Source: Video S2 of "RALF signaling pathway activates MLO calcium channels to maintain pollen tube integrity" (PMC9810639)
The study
The authors work on Arabidopsis pollen and ask how RALF4 and RALF19, peptides that pollen tubes make and that bind receptor kinases at the tube surface, relate functionally to calcium signalling during pollen germination and tube growth. They use calcium imaging, mutants, and reconstitution in mammalian cells.

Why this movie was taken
It is the peptide-treatment recording; a separate movie with germination medium alone is the control. Pollen from plants expressing the calcium sensor GCaMP6s (under the Ubiquitin 10 promoter; brighter when cytosolic calcium rises) was germinated for about 6 h on agarose medium, and 500 nM RALF4 was applied. There is one panel, showing a pollen grain with its tube, imaged on an inverted fluorescence microscope with a 20x objective. The signal is displayed in green; the display colour scale is not explained. The label reads "Add RALF4"; the exact moment of addition is not stated. The printed clock runs from 00:00 to 03:49, apparently min:s, about 1 s per frame. No scale bar.

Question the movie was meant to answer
Does cytosolic calcium in the pollen tube change when RALF4 is applied from outside, and if so, when and where?

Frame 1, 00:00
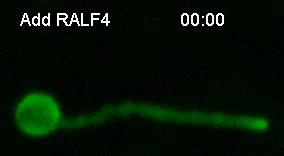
The pollen tube is a single cell that extends from the grain by tip growth: vesicles deliver new membrane and wall material to the apex while turgor stretches the wall there. In growing tubes generally, calcium enters through plasma-membrane channels at the apex, and pumps and stores remove it farther back, leaving a steep tip-high gradient that helps steer actin and exocytosis. In Arabidopsis, steadily growing tubes hold this gradient with little oscillation, whereas tubes that stop growing show brief tip calcium spikes on a lower baseline (PMC5853864). The tube also secretes RALF4 and RALF19, which are known from other work to bind receptor kinases ANXUR1/2 and BUPS1/2 at its own surface and to maintain wall integrity. Adding 500 nM RALF4 from outside asks whether this peptide signal can itself raise cytosolic calcium.

At the start, this tube is already about four grain diameters long and appears intact. GCaMP6s is brightest within the tube at its rounded apex, roughly twice the shank, which fits a modest resting tip-high gradient and suggests a living tube, though one frame cannot show whether it is growing. The grain is bright too, but its greater thickness, sensor content and possible wall autofluorescence mean that it need not hold more calcium. Because GCaMP6s is a single-wavelength sensor, changes from this state will tell more than absolute brightness. Whether RALF4 has yet reached the cell is unknown.

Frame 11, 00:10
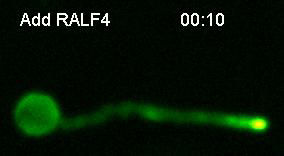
Cytosolic calcium is climbing at the tube apex, so the resting tip-high gradient is steepening. GCaMP6s brightens within about 3 s at the extreme tip and is still rising at 10 s, while the grain stays flat or dims slightly, arguing against a general illumination change. Channels in the apical membrane are probably opening faster than pumps can clear the calcium; CNGC18, GLR and MLO family channels are candidates from other work.

The rise is not only spreading from the tip. A separate subapical patch appears by about 5 s and only later merges with the apical signal, and another emerges near the bend in the shank by about 7 s. Buffered calcium diffuses too slowly to reach that far, so local entry or store release is likely, though moving cytoplasm could contribute. The tip has not visibly advanced, as expected over 10 s. RALF4 could be the trigger, but with addition time unknown, a spontaneous apical oscillation remains possible.

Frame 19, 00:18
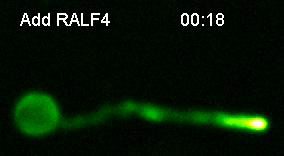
Calcium entry, or release from stores, is still outpacing removal in the apical region, so the rise has become a sustained elevation that lengthens along the front of the tube. GCaMP6s climbs steadily over these 8 s, with its peak staying just behind the apex and reaching the top of the display range, so further increase there may be hidden. Behind it, the subapical cytosol fills in strongly, and the rear edge of the high-calcium zone moves back by about one to two tube widths. Buffered diffusion from the tip could cover that distance in this time, and the earlier subapical patch lies in its path, so local input probably adds to it; pumps and buffering limit the spread.

The shank joins in at fixed places. The patch just tipward of the bend grows by about half, and a second one switches on at the crest of the bend from about 12 s, with dimmer cytosol left between them and the tip. Staying in place weakens my earlier suggestion of moving cytoplasm and favours local calcium rises, although sensor-rich cytoplasm could exaggerate them. The basal shank and grain remain steady, so the response is regional. The tip has not visibly advanced. A RALF4 response fits, but a spontaneous event is not excluded.

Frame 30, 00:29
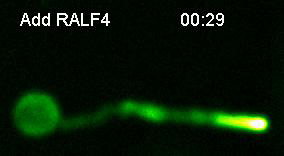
The front of the tube is holding and deepening its calcium elevation rather than sending a wave toward the grain. GCaMP6s has brightened gradually, and the part of the apical dome at the top of the display range has enlarged, so the true peak there can no longer be followed. The subapical cytosol behind it also keeps rising, yet the rear edge of this high-calcium zone moves back by only a fraction of a tube width in 11 s. Influx or release therefore probably still exceeds removal inside the zone, while pumps and buffers restrain its spread.

The bend patches brighten in place and begin to join, and a weaker patch strengthens slightly behind the apical zone. Dimmer cytosol still separates these regions, which favours local calcium sources, although uneven sensor or tube thickness could contribute. The basal shank and grain hardly change. With no fall yet at about 29 s, a brief spontaneous spike is less likely; a slow oscillation is not. No tip advance is resolvable.

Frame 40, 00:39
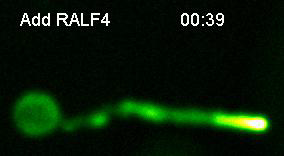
Calcium is now rising in the basal shank too, at a new site of its own. GCaMP6s lights up a compact patch between the bend and the grain, faint by about 34 s and then brightening in place until 39 s, while a weaker patch appears next to the grain at the end. The cytosol between the new patch and the bend stays dim, so calcium has not simply diffused back from the bend. Local influx or store release is more likely, though cytoplasm unevenly packed around vacuoles could exaggerate the patchiness.

The mid-shank fills in at the same time: the stretch between the bend and the apical zone rises severalfold less than the tip, but still by more than half, and becomes more even. No continuous wave runs back. The apex came first and the basal shank last, yet this mid-shank stretch lies nearer the tip than the bend and rose after it, so a simple tip-to-grain relay does not fit; differing local sensitivity to RALF4, or sites that fire semi-independently, would. The apical elevation persists with only slight growth of its saturated part, and the grain remains flat. A sustained response reaching the basal shank is harder to explain as an ordinary tip oscillation, but the control is needed.

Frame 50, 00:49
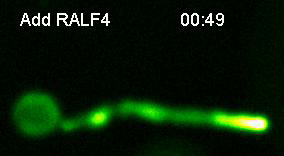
The calcium response is now strongest in its growth at the basal shank, while the bend has reached a plateau. GCaMP6s in the compact patch between bend and grain climbs steadily for the whole 10 s without moving, more than doubling, and it now outshines the bend. The small patch beside the grain also strengthens by about half. At the bend, the main patch levels off and the smaller one at its crest dims only slightly. Because neighbouring stretches of one cytoplasm are at different stages, each probably has its own balance of entry or store release against pumping. This supports local sources over diffusion and argues against drifting illumination; a gradual loss of focus, seen in the softening grain outline, could explain the small dimming at the crest. A cytoplasm-rich pocket or a nucleus containing sensor could make the basal patch look more compact.

The apex holds its elevation, with saturation hiding its true peak, and the grain stays flat. So entry and removal may now be close to balance at the bend, but neither it nor the tip shows clear recovery. No tip advance is resolvable.

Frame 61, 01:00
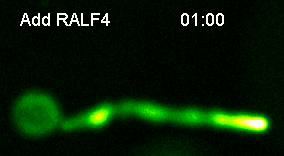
Cytosolic calcium keeps rising in the basal shank while the tip has stopped climbing, so the response is redistributing along the tube. The basal GCaMP6s patch brightens more slowly than before and lengthens toward the bend, and the cytosol between it and the grain fills in, blurring the small patch there. Spread over such short distances could be buffered diffusion from a local source, although streaming cytoplasm could also stretch the patch.

The bend holds near its plateau, consistent with pumps there now roughly matching entry or release. Meanwhile the mid-shank, between bend and apical zone, begins a second rise: a weak focus emerges there from about 50 to 53 s on top of the earlier even elevation, and the rear flank of the apical zone brightens with it. A fresh rise behind the tip at this stage favours semi-independent sites over a single front passing along the tube.

The apex remains high, its saturated core slightly smaller, which hints at a plateau rather than clear recovery; slow defocus could contribute to that. The grain stays flat, and no tip advance is resolvable.

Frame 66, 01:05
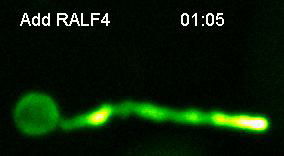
The tube keeps its pattern of separate high-calcium regions, and little of the change here can be read as new calcium entry. GCaMP6s is nearly steady until about 01:03. Then the basal patch, the bend, the mid-shank focus and the rear of the apical zone all brighten within about 2 s, just as the grain and tube outlines sharpen and narrow. A refocus would do this by concentrating the same light, so a real rise at any one site cannot be separated from it.

The sharper view does support the patches as distinct regions within one cytoplasm, with dimmer cytosol between them, including around the mid-shank focus. Whether each reflects local calcium input or densely packed, sensor-rich cytoplasm remains open.

The apex remains saturated, with no visible recovery or resolvable tip advance.

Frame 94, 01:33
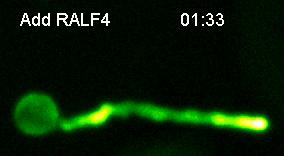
Calcium removal outpaces supply through much of the tube, until a second, partial rise begins at several separate places. Until about 01:23 the mid-shank focus fades, the bend loses roughly a third of its GCaMP6s signal, and the saturated part of the apical signal shrinks toward the extreme tip. Pumps are probably gaining on entry or release, but the tip remains highest.

From about 01:24 that decline reverses. The cytosol beside the grain, which had dimmed, lights up as a separate spot within 4 s and roughly doubles by 01:33, while the bend and the subapical patch recover by about 15 percent and the apex by less, all starting within 2 to 3 s of one another. The mid-shank merely stops falling. Sites so far apart could not be linked by diffusion in that time, so a shared trigger, perhaps a change in membrane voltage or in peptide reaching the surface, is a guess worth making. The grain stays steady and outlines stay equally sharp, so focus or illumination is a poor explanation.

The basal patch loses its brightest core while its flank extends grainward, which fits buffered diffusion from a weakening source, although moving cytoplasm could contribute. No tip advance is resolvable, even over this longer interval.

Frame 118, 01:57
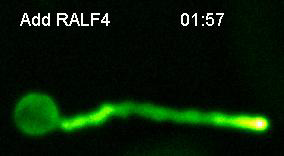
Calcium removal keeps gaining over supply in the tube, and the tip-high gradient is sharpening again from the rear. GCaMP6s fades steadily in the subapical patch and the cytosol joining it to the apex, leaving the strongest signal in the dome. Only a small saturated core remains there, so apical entry probably continues while pumps and stores clear the cytosol behind it. The mid-shank also dims and evens out.

In the basal shank, the old peak declines gradually while the cytosol toward and beside the grain brightens, until the stretch is nearly uniform. Buffered diffusion over about 24 s could level such a short distance, but continuing input near the grain or moving cytoplasm may contribute. The patch's tipward edge nevertheless stays abrupt, so spread is not equal in both directions; a vacuole, an obstruction or uneven sensor could explain this.

The steady grain argues against bleaching alone. Recovery is incomplete, and no tip advance is resolvable.

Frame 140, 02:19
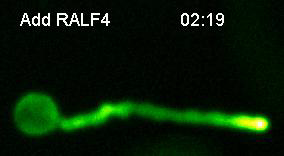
The basal calcium signal is shifting tipward through the bend while the tube near the grain clears. GCaMP6s first brightens at the grainward corner of the bend, peaking around 02:04. It then fades slowly there, while the next stretch toward the tip, dim at 01:57, fills in over about 15 s. The abrupt edge I noted earlier was therefore not a fixed barrier. One or two tube widths in that time is within reach of buffered diffusion, but the advancing edge stays fairly distinct, so local calcium input at the bend or sensor-rich cytoplasm moving tipward may contribute.

Farther forward, the mid-shank dims and the separate subapical patch melts into an even decline. The apical zone holds, its small core still saturated, so it now stands out more sharply: supply at the tip probably still matches removal while the cytosol behind it recovers. The grain stays nearly steady, and no tip advance is resolvable; persistent high apical calcium here does not accompany visible growth.

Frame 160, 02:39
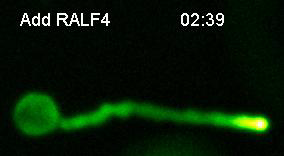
Calcium removal now dominates from the grain through the bend, and the late basal response is decaying in place. GCaMP6s in the bend's grainward corner loses its peak gradually over about 10 to 13 s, and the basal shank fades with it, until the two are nearly even. The stretch just tipward of that corner changes much less, and its forward edge stops advancing. The tipward shift I described has therefore stalled at the bend, which argues against a self-propagating wave and fits a local rise that spread briefly before pumps and stores caught up. Redistribution of sensor-rich cytoplasm remains possible.

The apical zone holds its brightness and small saturated core, so continuing entry at the tip probably still balances removal there, though saturation could hide modest changes. This contrast with the fading base, and the nearly steady grain, make bleaching or defocus poor sole explanations. The cell is returning toward a single tip-high gradient, but no tip advance is resolvable.

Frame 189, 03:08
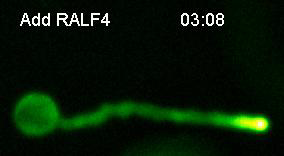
Calcium clearance continues in the rear half of the tube, with little sign of new input there. GCaMP6s fades gradually and almost evenly from the basal shank through the bend over these 29 s, erasing most of the contrast between former patches. Pumps and stores probably account for this, with diffusion levelling what remains; the nearly steady grain makes bleaching alone unlikely.

The mid-shank departs from that trend. A small, weak focus switches on there at about 02:59, rises by half within some 7 s and persists at 03:08, while cytosol between it and the apical zone dims. That gap argues against spread from the tip and suggests minor local release or entry, although a moving pocket of sensor-rich cytoplasm could look the same. Recovery is therefore not uniform.

The apical elevation persists, but it has begun a slight, steady fall of about 3 percent, its core slipping just below the top of the display range. Entry there probably still nearly balances removal. The tip still shows no visible advance, suggesting very slow or stalled growth, but without a pre-treatment record this cannot be attributed to RALF4.

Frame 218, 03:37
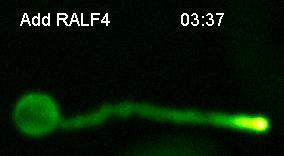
The tube is settling toward a single tip-high calcium gradient, and clearance behind the apex is now slow. GCaMP6s falls a little further from the basal shank through the bend. The weak mid-shank focus spreads out and fades over the first 10 to 15 s, blending into its surroundings, then firms up slightly around 03:25 to 03:30 before fading again, without travelling. That fits a small local release or entry, briefly renewed, that pumps and diffusion level, although shifting sensor-rich cytoplasm would look similar. No other site appears, so the semi-independent rises seen earlier have largely run down.

The apical zone keeps its length and position, but its signal continues to fall by about 3 percent, steadily and by more than the frame-to-frame flicker, while the grain falls by only about 1 percent. The core is now clear of the display ceiling, so this looks like the start of a very slow apical recovery; the display compresses bright values, so its true size is uncertain. Sustained entry there probably still comes close to balancing removal. The front and rear of the tube have therefore responded with different durations: prolonged at the tip, transient in the shank. No tip advance is resolvable.

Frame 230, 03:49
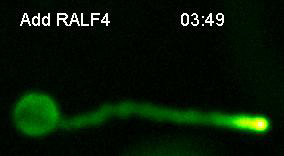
The tube ends the recording with calcium still high at the apex while the shank has largely cleared. GCaMP6s fades marginally from the basal shank to the mid-shank, no new focus appears, and the apical zone keeps its length. The apical signal, now below the top of the display range, continues its slow decline by a few percent, so removal there probably slightly exceeds entry, without approaching the starting level. The grain is nearly steady and no tip advance is resolvable.

Over the whole movie, cytosolic calcium rose first at the apex, within seconds, and stayed high there for more than three minutes; the shank answered with separate, transient rises, and the grain barely responded. This fits RALF4 activating calcium entry through receptor kinases and channels, but the movie identifies neither. The tube given medium alone showed only passing tip rises and no patches in the shank, which supports the attribution to RALF4, although one tube each and an unstated addition time leave it short of proof.

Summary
A pollen tube grows at its tip, where calcium entering the apical cytosol helps steer secretion, while pumps and stores clear calcium farther back. This tube began with a modest tip-high gradient, reported by GCaMP6s. From 00:03 to 00:10 apical calcium climbed, the high zone lengthened by one to two tube widths by 00:18, and by 00:29 much of the dome had reached the top of the display range. The shank did not carry a continuous wave. Separate regions rose behind the tip and at the bend (00:05 to 00:12), in the mid-shank (about 00:27, again from about 00:50) and in the basal shank (from about 00:34). The basal region was strongest near 01:05, although a refocus at 01:03 exaggerated that peak. Removal then overtook supply, but at about 01:24 the bend, the subapical patch and the apex partly rebounded while a new rise began beside the grain; the late basal signal spread to the bend by 02:19. By 02:39 the shank was well into recovery, with the base and bend still about two to three times their starting signal, and by 03:49 it was only somewhat above it. A small mid-shank rise at 02:59 was the last new event. The apex stayed elevated in a shorter zone, probably through continued entry, and declined slightly after about 02:40. The grain held nearly steady, and the tip did not visibly advance.

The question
The movie answers largely. Cytosolic calcium clearly changes: the tube at 00:00 has a weak apical signal, the apex rises within 10 s, and 00:39 shows an intense apical zone with separate patches at the bend and basal shank. By 03:49 the shank has nearly recovered, but the apex remains far above its starting level. Where and when are therefore clear on the movie's clock. The medium-only movie supports RALF4 as the cause: there the tip signal, already raised at the start, falls within about 15 s and then shows only passing rises, with no lasting elevation and no shank patches, though its grain signal also halves, so focus or bleaching lowers it. Addition time is unstated, there is no long baseline, and each movie shows one tube. Neither receptor nor channel is identified. Other work disagrees on direction: 250 nM synthetic RALF4 lowered apical calcium in growing tubes measured with a ratiometric sensor (PMC11591785), so medium, peptide source or growth state may matter.

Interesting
First, the shank rises at semi-independent sites, with dimmer cytosol between them, yet several distant sites rebound within 2 to 3 s of each other at 01:24. This could mean clustered channels or receptors, or local store release, sometimes sharing a fast trigger such as membrane voltage. I am fairly sure of the separate sites and the rebound but unsure of their cause, since sensor-rich cytoplasm could mimic patches. A ratiometric sensor, ER calcium imaging, voltage recording and external calcium chelation would help.

Second, tip and shank recover differently: the apex is still high at 03:49, while the shank peaks and clears. Apical channels may stay open, or shank pumps may be stronger. I am fairly sure of the difference, less so of apical kinetics because of early saturation. Tip spikes in arrested Arabidopsis tubes recur about every 17 s (PMC5853864), far shorter than this elevation. Unsaturated imaging, peptide washout and channel or pump mutants could test this.

Third, high apical calcium accompanies no resolvable growth for nearly four minutes. Added RALF4 does stop growing tubes at once in other work (PMC11591785), but the medium-only tube here does not advance either, so both may already have stopped. Confidence in an effect is low; growth should be tracked before and after peptide, with inactive peptide and receptor mutants as controls.

